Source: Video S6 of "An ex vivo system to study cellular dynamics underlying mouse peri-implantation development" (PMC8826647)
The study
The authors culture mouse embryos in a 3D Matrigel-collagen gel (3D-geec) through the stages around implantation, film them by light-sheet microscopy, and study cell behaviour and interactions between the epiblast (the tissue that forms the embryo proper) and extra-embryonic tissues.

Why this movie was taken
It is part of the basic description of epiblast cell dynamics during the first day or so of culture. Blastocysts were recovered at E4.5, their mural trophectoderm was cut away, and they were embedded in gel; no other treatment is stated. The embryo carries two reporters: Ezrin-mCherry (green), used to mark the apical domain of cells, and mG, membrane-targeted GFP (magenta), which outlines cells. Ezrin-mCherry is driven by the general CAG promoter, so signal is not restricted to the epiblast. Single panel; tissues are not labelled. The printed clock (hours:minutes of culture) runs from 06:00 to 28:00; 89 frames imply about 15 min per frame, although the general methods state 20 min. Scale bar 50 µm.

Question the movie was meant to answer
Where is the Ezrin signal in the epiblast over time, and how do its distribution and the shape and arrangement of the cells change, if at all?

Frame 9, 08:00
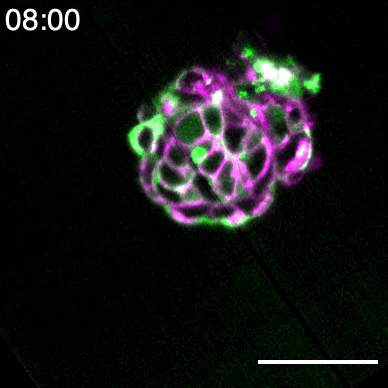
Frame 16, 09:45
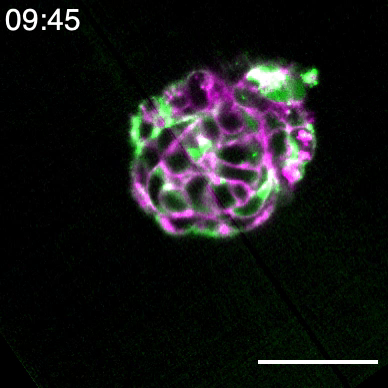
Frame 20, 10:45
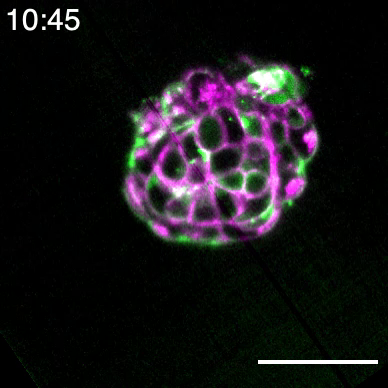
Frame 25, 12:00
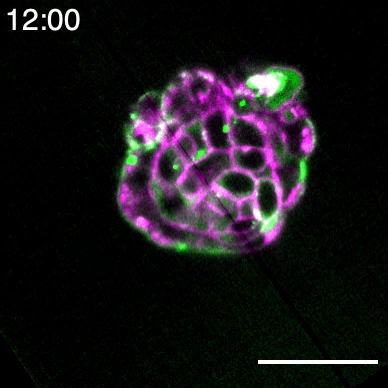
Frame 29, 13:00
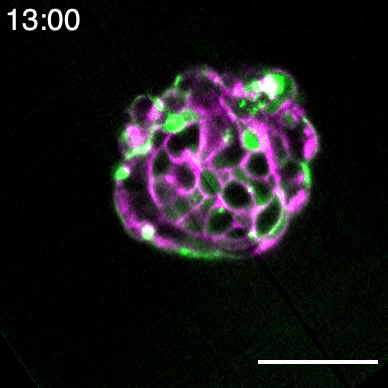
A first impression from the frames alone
Ezrin-only bodies may be acidified phagocytic compartments, because mCherry outlasts GFP at low pH. Seen: many compact bodies are strong for Ezrin-mCherry with little mG (inner cells at about 07:15 to 08:00, the trophectoderm border at 13:00, the left border at 19:45 to 21:30), while others carry both signals. Later apical material at the centre carries both. Established: GFP fluorescence is lost in acidic compartments whereas mCherry is largely retained. Inference: the pair of reporters may behave as an accidental pH sensor, so Ezrin-only bodies are lysosomal or engulfed remains and double-positive patches are membrane at the cell cortex. This could separate apical precursors from debris better than shape does, and it changes how the early scattered Ezrin is read. Bodies with high Ezrin cytoplasm and little membrane would also look Ezrin-only.

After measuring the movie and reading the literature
Ezrin-only bodies exist, but acidity is unproven
In this one mouse embryo many compact bodies glow for the Ezrin tag but only weakly for the membrane tag; they could be Ezrin-rich cell material with little membrane to label, or acid compartments that switched the membrane tag off, and the movie cannot decide between the two.

Whether these bodies are acidic cannot be settled here: no pH dye, bafilomycin, GFP antibody, death marker or z-stack is available, and none of five other movies carries both reporters.

The bodies themselves are real. Compact structures bright for Ezrin-mCherry and weak for membrane GFP occur among inner cells, at the trophectoderm border and in the outer layer of this one embryo. Channel shift is below one pixel, and 115 of 442 deep detections have at least a twofold Ezrin excess. Ratios form a broad spread, and mG-only bodies are also frequent (169 of 1295 detections).

In a true tandem sensor both colours share one molecule, so red without green means GFP was lost. Here the tags sit on different proteins, and mG is confined to membrane, so anything made of cytoplasm will look Ezrin-only. The first reader named this alternative, and I prefer it slightly. Only 8% of the 115 Ezrin-only detections have less mG than neighbouring cell interiors, though blur and compression may hide a loss. Two of five hand-followed bodies are 7-10 µm across, like a shrunken cell, and one of them breaks up; three are smaller.

Acidification predicts loss of GFP with time. Three of 24 double-positive tracks become Ezrin-only, 20 stay double-positive, none of nine Ezrin-only tracks reverses, and two of those nine become more extreme. The overall trend is weak (p=0.047) but in the predicted direction. One outer body appears to gain mG and then lose it. In a single plane, any such change may be movement through focus. An acidified minority is neither established nor excluded.

As a way to sort debris from apical precursors, colour has mixed success. From frame 25 to 55, 75 of 145 peripheral detections are Ezrin-only and none of 32 central ones. At frames 1-12, when it matters most, 8 of 27 central and 8 of 52 peripheral are. The outer apical surface also has Ezrin-dominant pixels, though averaged profiles stay below twofold.

The paper does not discuss these bodies, though Figure 6L shows them. Figures 6M and S4M plot 'Ezrin spots', and I found no stated rule for choosing them; whether such bodies were counted is unknown. The nearest opened paper already shows dead-cell clearance with acid labelling in mouse blastocysts.

Verdict: observation confirmed; cause undecided.

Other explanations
1. Acidified phagosomes or lysosomes (first reader), about 30% for a substantial share.
For: 3 of 24 double-positive tracks become Ezrin-only and 0 of 9 Ezrin-only tracks reverse. Two already Ezrin-only tracks become more so (log2 ratio 1.01 to 2.06, and 1.34 to 2.36), the second being the left-border body that I use as a cell-like example. In the left outer body mG goes 139 at frame 27, 100 at 30, 69 at 31, 72 at 34, with Ezrin 238, 242, 231, 183. The rimmed holes fit.
Against: 20 of 24 do not convert and p is only 0.047; mG is rarely below interior levels. The lower-left outer body appears to gain mG (112 at frame 61, 188 at 62, 198 at 63) and then lose it again (117 at frame 68), with gaps in the track. Plane change or overlap could explain any of these changes, in either direction.

2. Ordinary Ezrin-rich apical cortex, about 10%. At the outer lower surface, which faces the gel, 33% of 17,007 rim pixels bright in Ezrin have log2 ratio >1. But these pixels were chosen for bright Ezrin, and averaged edge profiles stay below twofold: Ezrin exceeds mG clearly only in the bottom sector at frames 5-40 and is equal or lower just inside the edge in the side sectors. This is a caution against reading the ratio as pH, not a strong refutation.

3. Display or registration artefact, about 5%. Channel offset is below 1 px; clipping and chroma blocks distort values but do not make bodies this large.

The remaining 10% is a mixture with no main cause.

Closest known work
Nearest, opened: PMC8085119. In mouse blastocysts neighbours engulf more than 20% of apoptotic cells, and almost 96% of TUNEL-positive nuclei coincide with LysoTracker; the authors could not tell engulfed cells from dying cells with their own lysosomes. Same: dead-cell clearance near this stage, acid association. Differs: dye-stained blastocysts, no Ezrin or mG. Left as new: only that such bodies may be visible as Ezrin-only in a live double reporter.
PMC11422238 (opened): mCherry-GFP in one tandem protein gives mCherry-only puncta in lysosomes. Same: the principle. Differs: both colours on one protein, which is not so here.
PMC3931630 (opened): mCherry resists acid quenching, its fluorescence persists in lysosomes, and it can be cut from its partner. Same: the principle.
PMC11024195 (epHero, abstract only): ratiometric cytoplasmic probe for acidification of engulfed dead cells. Same: the proposed use. Differs: designed sensor.
PMC3991392 (abstract only): the epiblast rosette forms without needing cell death. It bears on the paper's apical story, not on the bodies.

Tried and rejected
Two clean ratio classes: not found, the distribution is broad. GFP loss below the level of ordinary cell interiors: 8% of 115. Consistent conversion to Ezrin-only: 3 of 24 tracks. Ratio as a clean marker of non-apical material: not clean, since a third of Ezrin-bright outer-surface pixels exceed twofold, although averaged profiles do not. Cell-like size for all bodies: only 2 of 5. Channel shift: below 1 px. Seeded tracking of the inner-cell body in frames 4-16 jumped between neighbours and is not used; a sixth seed was double-positive from the start. No control in the other movies. Literature searches gave no closer match.

